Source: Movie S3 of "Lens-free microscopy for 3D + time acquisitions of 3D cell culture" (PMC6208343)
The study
The authors built a lens-free holographic microscope that works inside an incubator, and use it to film large volumes of label-free 3D cell culture over several days. The cells are RWPE-1, an immortalised, non-neoplastic human prostate epithelial line, seeded on the surface of a Matrigel drop.

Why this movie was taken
It is a region of interest from the first of two long experiments (no beads in the gel), chosen to follow one cluster of cells. There is no fluorescent label: images are holographic reconstructions from many illumination angles, apparently shown here as a single xy view. Colour codes depth, not a marker: blue is highest, red is deepest. The green outline was drawn by the authors around the cells of interest. The printed clock is hours:minutes since the start of the culture, from 67:51 to 277:09 (183 frames, on average a little over an hour apart). Culture medium was changed at about 234 h. Scale bar 100 µm.

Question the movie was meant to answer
How do the outlined cells change in size, shape and position over several days, and how do they and the neighbouring cells behave relative to each other?

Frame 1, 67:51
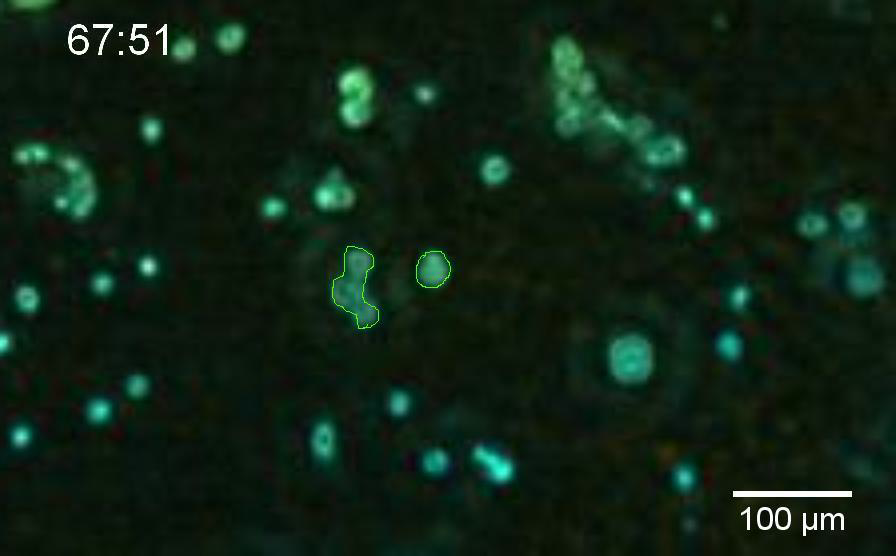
RWPE-1 cells are non-neoplastic prostate epithelial cells that, in other work, use integrins to bind the laminin and collagen IV of Matrigel and E-cadherin to hold one another. With those cues and growth factors from the medium, they typically divide into rounded acini, which may polarise around a lumen. Because the gel is soft, cells can also pull on it and remodel it, so neighbours may influence each other without touching. The movie asks how growth, migration and adhesion combine over nearly nine days to decide which cells stay separate and which join.

Almost three days after seeding, the culture is sparse and uneven. Many bodies roughly 15-20 µm across are probably single rounded cells, while a smooth sphere near 35-40 µm is probably a small multicellular acinus. Other cells form curved or branching chains, which could come from division, from aggregation, or from both; one frame cannot separate these. The outlined cells are two separate units: a bent, lobed group about 70 µm long, probably several adhering cells, and a compact body about 30 µm wide, either one large cell or a few tightly packed ones. A gap of roughly 40 µm lies between them, with no visible bridge. Similar depth coding suggests both lie at nearly the same level, so they could plausibly meet.

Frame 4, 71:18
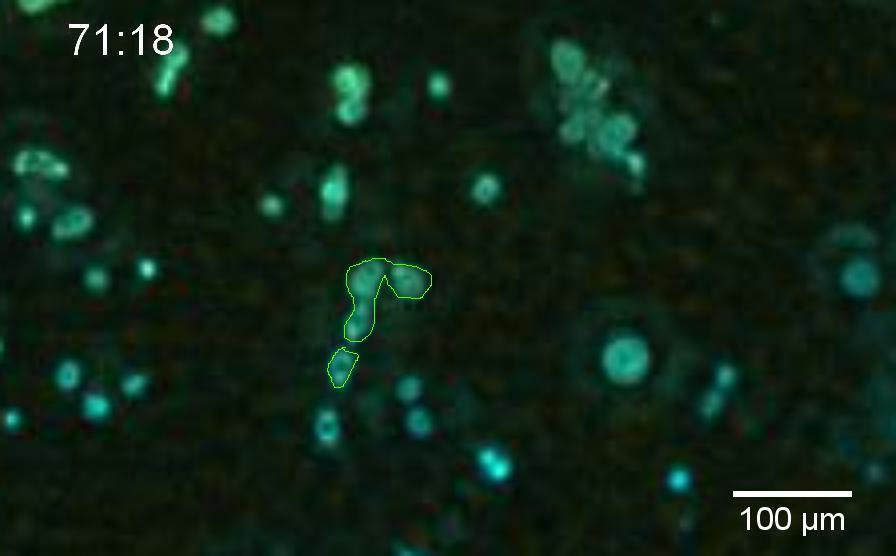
The outlined cells behave as a loose, motile group that makes and breaks contacts within about an hour. The bent group first separates into three bodies, showing it was indeed multicellular. By 70:09, two of these appear to have joined the compact neighbour, closing the gap, while the third stays apart. By 71:18 the joined cells have stretched into a hook reaching back toward the straggler, which, if it is the same body throughout, has moved roughly 50 µm in 3.5 h. That is too fast for growth or division to explain, so actomyosin-driven crawling on integrin attachments is likely, with cell-cell junctions still too weak to hold the group together.

The neighbours show both outcomes: the curved chain fragments, whereas the large branching aggregate draws in, apparently gathering the two cells trailing from it. The isolated sphere barely moves, consistent with a cohesive acinus whose cells grip one another more than the matrix.

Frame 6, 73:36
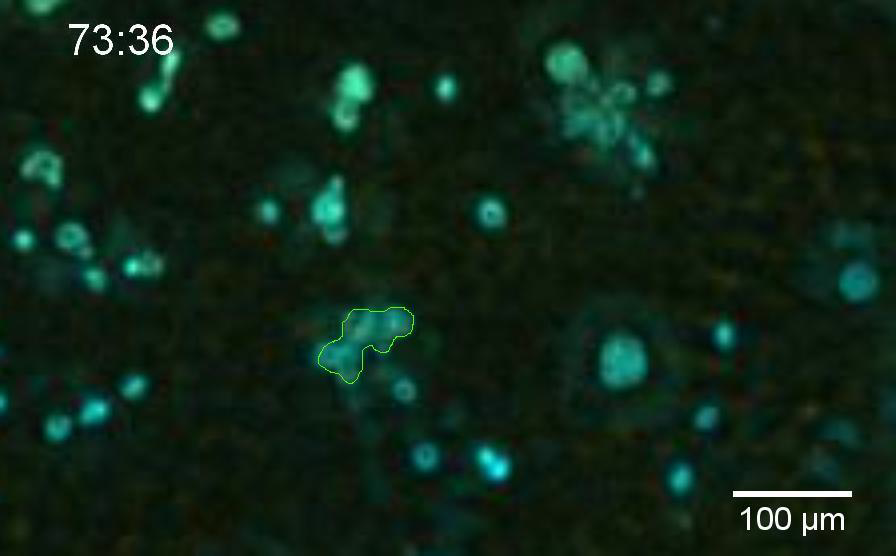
The outlined cells reunite and then pull together, so the weak contacts seen earlier can be rebuilt and can carry tension. By 72:27 the hook and the straggler form one continuous strand about 125 µm long; by 73:36 it has shortened to a lobed cluster of about 85 µm. The upper cells advance roughly 40 µm toward the straggler, while the far tip first extends and then retracts. Both ends closing in suggests actomyosin contraction transmitted through new, probably E-cadherin-based junctions, although each cell crawling toward its neighbours would look similar. The single cell below the straggler vanishes as the strand reaches toward it; it was probably recruited, but it may have left this depth.

Elsewhere, contacts remain reversible. The large aggregate loosens again, with a rounded body standing out at one end and a small cell detached, so its earlier drawing-in was temporary. A nearby pair separates to about 70 µm, while the sphere stays put.

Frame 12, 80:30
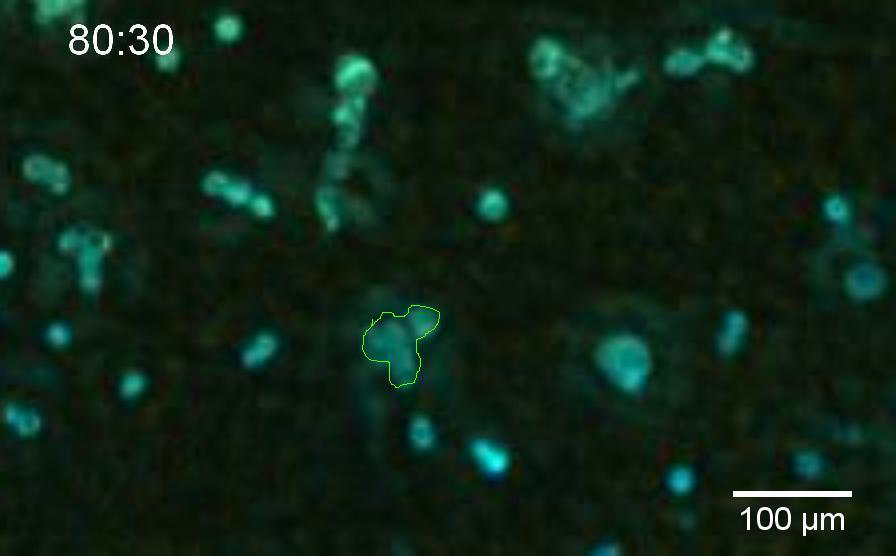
The outlined group exchanges cells while becoming more compact. By 74:45 a single cell appears just beyond its lower-left tip, probably shed from it, then moves about 40 µm away. The rest draws into a triangular cluster through 78:12. By 79:21 it is joined to the previously separate cell below; an hour later that arm has shortened into a lobe of a group 65-70 µm across. Contact followed by retraction fits a new junction being loaded by actomyosin, though the recruit may also have crawled inward.

Neighbours assemble similarly. Two single cells converge on a nearly stationary third and form a row by 80:30; one covers roughly 90 µm in 4.6 h, again crawling speed. Above the outlined group, a small cluster opens within about an hour into a nearly continuous strand with the pair above it. Mutual pulling through the gel could guide these encounters, but chemical cues or chance are possible. The large aggregate elongates, then shortens, while the sphere holds its position.

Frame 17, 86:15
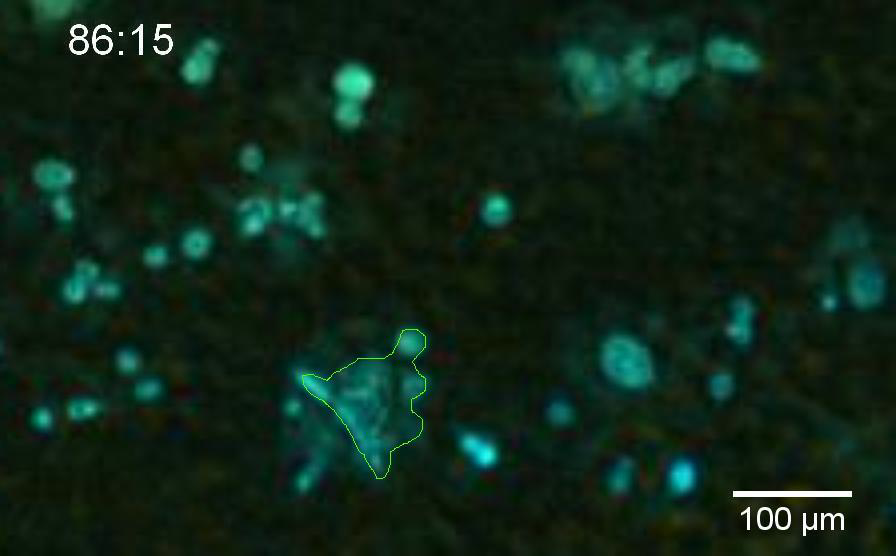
The outlined group stops compacting and becomes a recruiting, spreading assembly. By 82:48 the two- or three-cell body to its left has stretched from about 30 to 55 µm and points at the group, which has itself drawn out a tip toward it. By 83:57 that body is gone from its place and the group has an arm there, so it was probably captured. The cell below also disappears as the group reaches its position. By 86:15 the group spans roughly 105 by 125 µm, too large an increase in about 6 h for proliferation alone; recruitment plus flattening on the matrix fits better. Its straight or inward-curving edges between pointed corners suggest contractile tension held by integrin anchors. The paired reaching before contact is compatible with pulling through the gel, though chemical attraction remains possible.

Elsewhere, the strand above the group breaks by 81:39, and a cluster to the left scatters into single cells by 83:57, some regrouping later. The row of three rounds up, then meets its elongated neighbour by 86:15. The sphere stays put.

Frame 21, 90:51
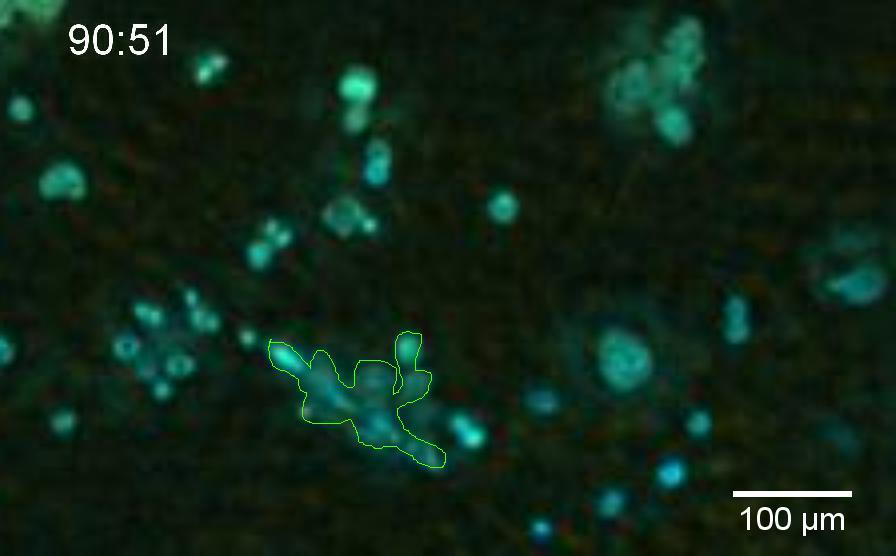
The outlined assembly changes from a spread sheet into a long, branched strand, probably by cells repositioning and reaching rather than by growth. It narrows to a wedge within about an hour, then by 90:51 spans roughly 150 µm between its tips. Most of the late lengthening comes in the last hour, when both ends extend and lobes separated by deep notches appear, suggesting weaker or rearranging cohesion. A single cell first seen beside the lower tip at 87:24 travels about 100 µm away in 3.5 h; it may have been shed or have come from another depth.

The upper-left tip now nearly touches a small cell of a neighbouring assembly. There, scattered cells first line up in an arc, then form a loose ring, shifting toward the outlined group. This approach from both sides strengthens the case for mutual guidance, mechanical or chemical, without telling them apart. Meanwhile, the large upper aggregate compacts from about 165 to 110 µm, while the sphere stays put.

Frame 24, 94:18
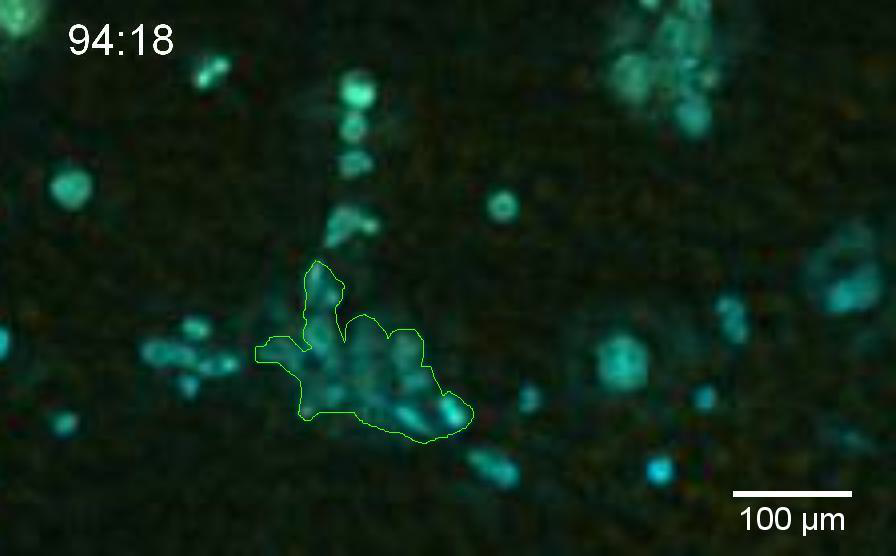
The outlined assembly grows mainly by capturing neighbours, then fills in between its branches. By 92:00 it has joined the bright cell at its lower right, while two or three cells above its upper-left tip line up toward it. By 93:09 they have left their place and an arm fills it, so they were probably incorporated. The group now spans about 185 by 155 µm. Its notches largely close by 94:18, so the earlier branching looks like cell rearrangement, not lasting loss of cohesion. Strengthening junctions and cells spreading into the gaps would both do this.

The new arm and the small cluster above it now point at each other across a narrow gap, while the left-hand ring collapses into a branched row facing another arm. Such paired reaching again fits traction through the gel, with chemical guidance possible. An elongated body nears the lower-right tip, having either crawled in or partly come from cells shed there. The large aggregate lengthens again; the sphere holds position.

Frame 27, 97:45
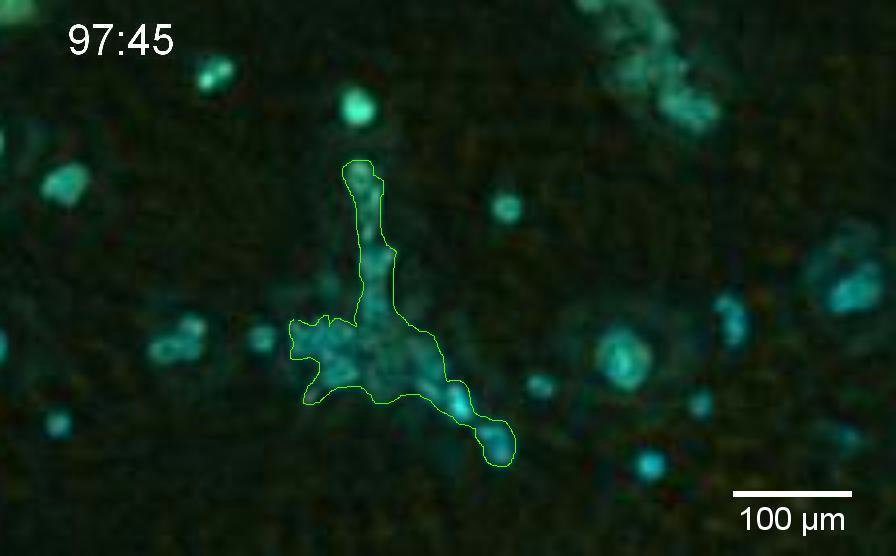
The outlined cells recruit neighbours along two arms, then shorten them, which fits new junctions coming under tension. By 95:27 the upper arm has joined the small cluster it pointed at and the lowest of the three cells lined up beyond. By 96:36 it has taken in the next cell and straightened, as a strand pulled from both ends would. Meanwhile the elongated body off the lower-right tip stretches to about 80 µm, then bridges the gap, making the assembly roughly 345 µm from tip to tip.

In the next hour that span falls to about 280 µm. The lower arm shortens most, and the upper arm thickens and backs away from the last bright cell, which barely moves and stays uncaptured. Actomyosin contraction is likely, though individual crawling may contribute.

Adhesion is less secure on the left. Part of the facing row seems to transfer to the group by 96:36; then that arm retracts about 40 µm and a single cell appears in the gap, probably left behind. The sphere remains in place.

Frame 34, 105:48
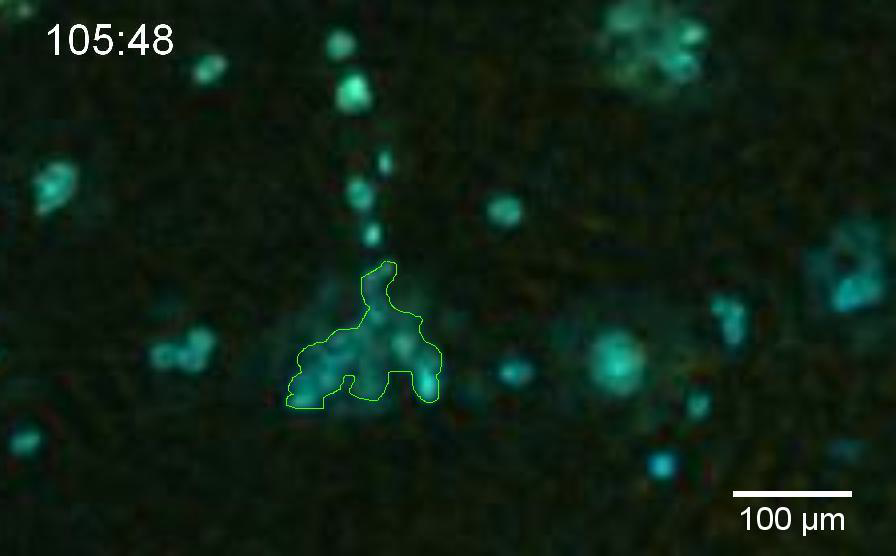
The outlined assembly continues to pull inward until its upper arm fails, so its weakest junctions no longer match the tension along the strand. It first recovers loose cells: by 98:54 the left arm reaches the single cell beside it, and the lower-right tip, briefly detached, is rejoined by 100:03 and drawn in by 102:21. The upper arm backs off only about 20 µm, then thins into a beaded strand by 103:30. By 104:39 it has broken, leaving three rounded bodies that stay roughly in line while the main group withdraws to about 125 by 130 µm. Rupture of cell-cell junctions under actomyosin tension fits best, though cells detaching to crawl independently is possible.

The arm's tip probably also shed a cell, seen at 102:21 beside the bright neighbour that had escaped capture. The two merge in outline by 103:30, then a body appears on the neighbour's far side, suggesting a brief contact. The large aggregate becomes rounder; the sphere stays put.

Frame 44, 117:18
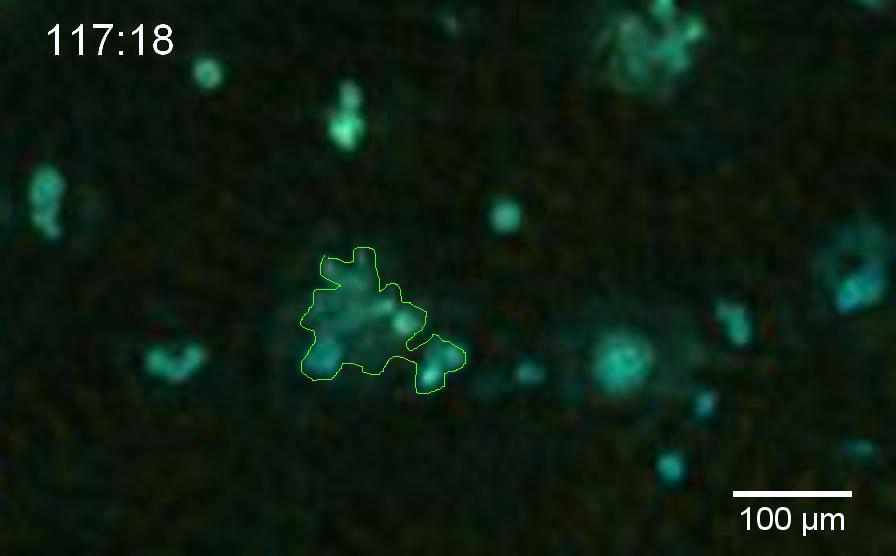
The outlined assembly recovers the cells its broken arm left behind, so that rupture was temporary. The three separated bodies first shift only slightly toward the group as its tip withdraws, which hints at traction through the gel or thin links too fine to resolve. The upper two touch by 109:15 but part again by 110:24, when the lowest body is no longer separate and the group has a knob at its top. At 111:33 one small body remains outside; by 112:42 that is gone too. All three were probably incorporated. Their approach speeds up close to the group, from roughly 10 µm/h to about 30 µm/h in the last hour, so a new contact may be reeling them in, although free crawling can be as fast.

The main mass fills its lower notches and rounds to about 105-115 µm across, suggesting that cohesion is regaining ground. Its lower-right cells behave differently, spreading toward the single neighbour without catching it, while their neck to the group thins.

The bright pair that escaped capture now closes up and moves 30-40 µm toward the group, again consistent with mechanical or chemical guidance. The sphere holds its position.

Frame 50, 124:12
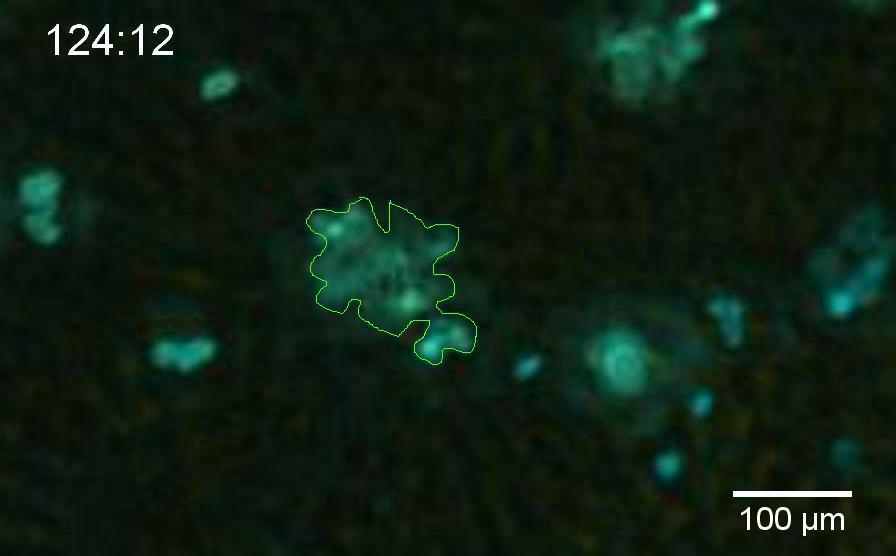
The outlined assembly captures the bright pair that once escaped it, after approach from both sides. The pair closes into one body and travels roughly 65 µm toward the group between 117:18 and 123:03, averaging 10-12 µm/h but fastest in the last hour. The group first draws its upper edge back, then extends a finger about 30 µm long toward the pair by 121:54. By 124:12 the pair is gone from its place and a bright corner marks the join. The group's far edge also advances some 35 µm, as opposing traction would predict, though chemical guidance remains possible.

The single body to the upper right stays put until about 121:54, then shifts toward the group and disappears as an arm reaches there, so it was probably captured too. The main mass widens to about 130 µm, mostly by recruitment and spreading. Its lower-right lobe follows, keeping its narrow neck, but leaves the nearest single cell uncaptured.

Farther away, the large aggregate extends a bright arm, while the sphere stays in place; its intermittent ring could be a lumen or only diffraction.

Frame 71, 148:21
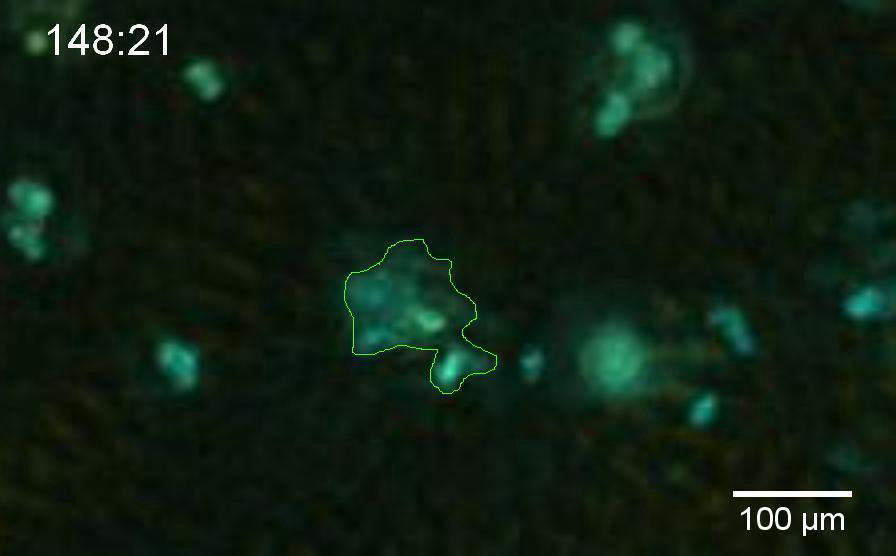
The outlined cells now consolidate rather than recruit: over 24 h they visibly capture no new neighbour. The pair taken in at 124:12 rounds into a knob by 127:39. A knob, probably the same one, sits about 60 µm farther along the rim by 132:15 and is absorbed by 136:51, either by crawling over its neighbours or by being carried as the mass turned. The main mass narrows from about 130 to 90-95 µm, mostly by 132:15, and loses its notches. Stronger cohesion and cortical contraction would do this, though cells stacking in depth would also shrink the outline. It contracts toward the lower-right lobe, which stays firmly attached and so may act as an anchor. By 148:21 its far side spreads again to a pointed corner, so compaction is not final.

Neighbours vary: the large aggregate rounds by 143:45, then opens into lobes, while the right-hand cluster breaks up or leaves this depth. The stationary sphere, now roughly 50-55 µm, has probably grown by division since day three.

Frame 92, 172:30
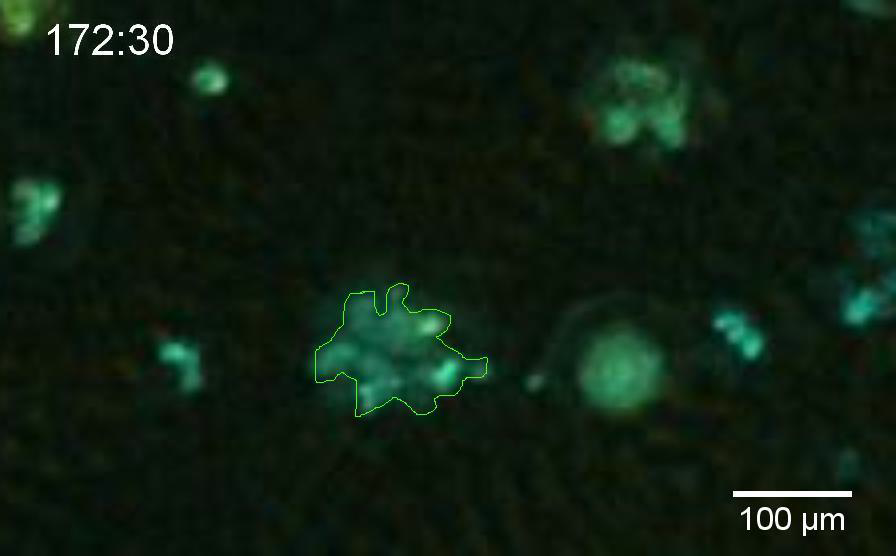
The outlined cells fuse their two domains into one mass, but this does not mature into a smooth acinus. The main mass first pulls in its upper edge by about 30 µm and rounds up by 152:57-156:24, leaving only a narrow neck to the lower-right lobe. The contact then widens by 159:51, narrows again by 169:03, and is broad by 172:30. The lobe barely moves while the mass shifts toward it, strengthening the case that it is an anchor. Pointed lobes now surround a cluster about 145 by 110 µm. Contractile cohesion thus seems to compete with outward matrix traction; the overall span gives no clear sign of growth.

The sphere, by contrast, widens to about 70 µm, mostly after 159:51, probably by division, with lumen swelling possible. The single cell between them shrinks in outline and remains uncaptured; it may be dying or changing depth. The large aggregate extends a body that appears separated at 169:03 and is probably back at its edge by 172:30.

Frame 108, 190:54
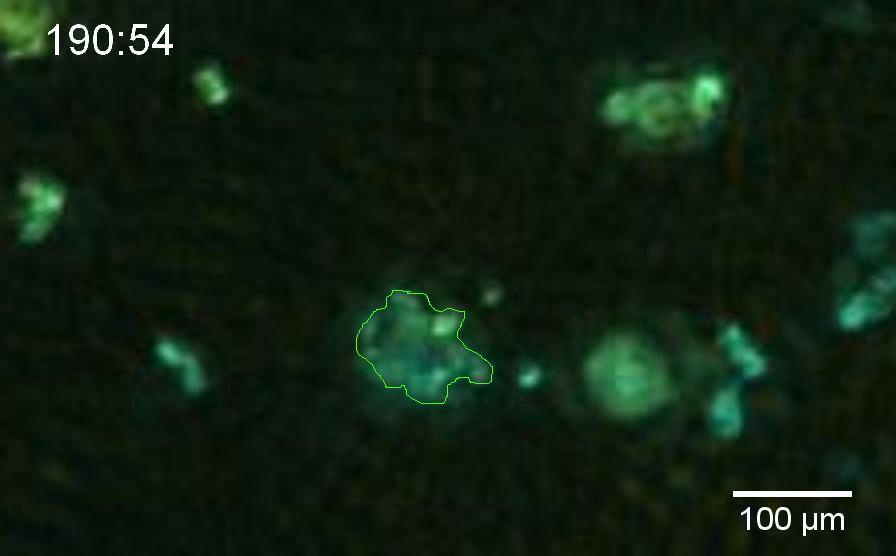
The outlined cells swing from spreading back to contraction, so outward traction still wins only for a few hours at a time. The group first widens from about 145 to 175 µm by 178:15, then pulls into a triangle with a drawn-out lower-left tail at 181:42. By 182:51 the tail is gone and its far edge has withdrawn roughly 40 µm while the lower-right tip holds, again consistent with an anchor there. The group stays near 110 µm wide, fitting actomyosin contraction through intact junctions. A small body beside the upper-left rim appears only at 185:09, too briefly to call a shed cell.

The large aggregate meanwhile seems to pass cells to a neighbour. Its cell-tipped arm reaches about 100 µm by 181:42 and at 182:51 is a spindle trailing a thin thread. By 184:00 the spindle is gone from the arm's place and the right-hand cluster ahead of it has a new body about the same size, so the cells probably detached and crawled across. By 186:18 two cells leave that cluster, and they join the small chain by 187:27. At 190:54 a clump stands out from the chain's lower side, either the arrivals passing on or cells they displaced.

The uncaptured single cell brightens again, making my earlier suggestion of death less likely than a depth change. The sphere remains near 70 µm.

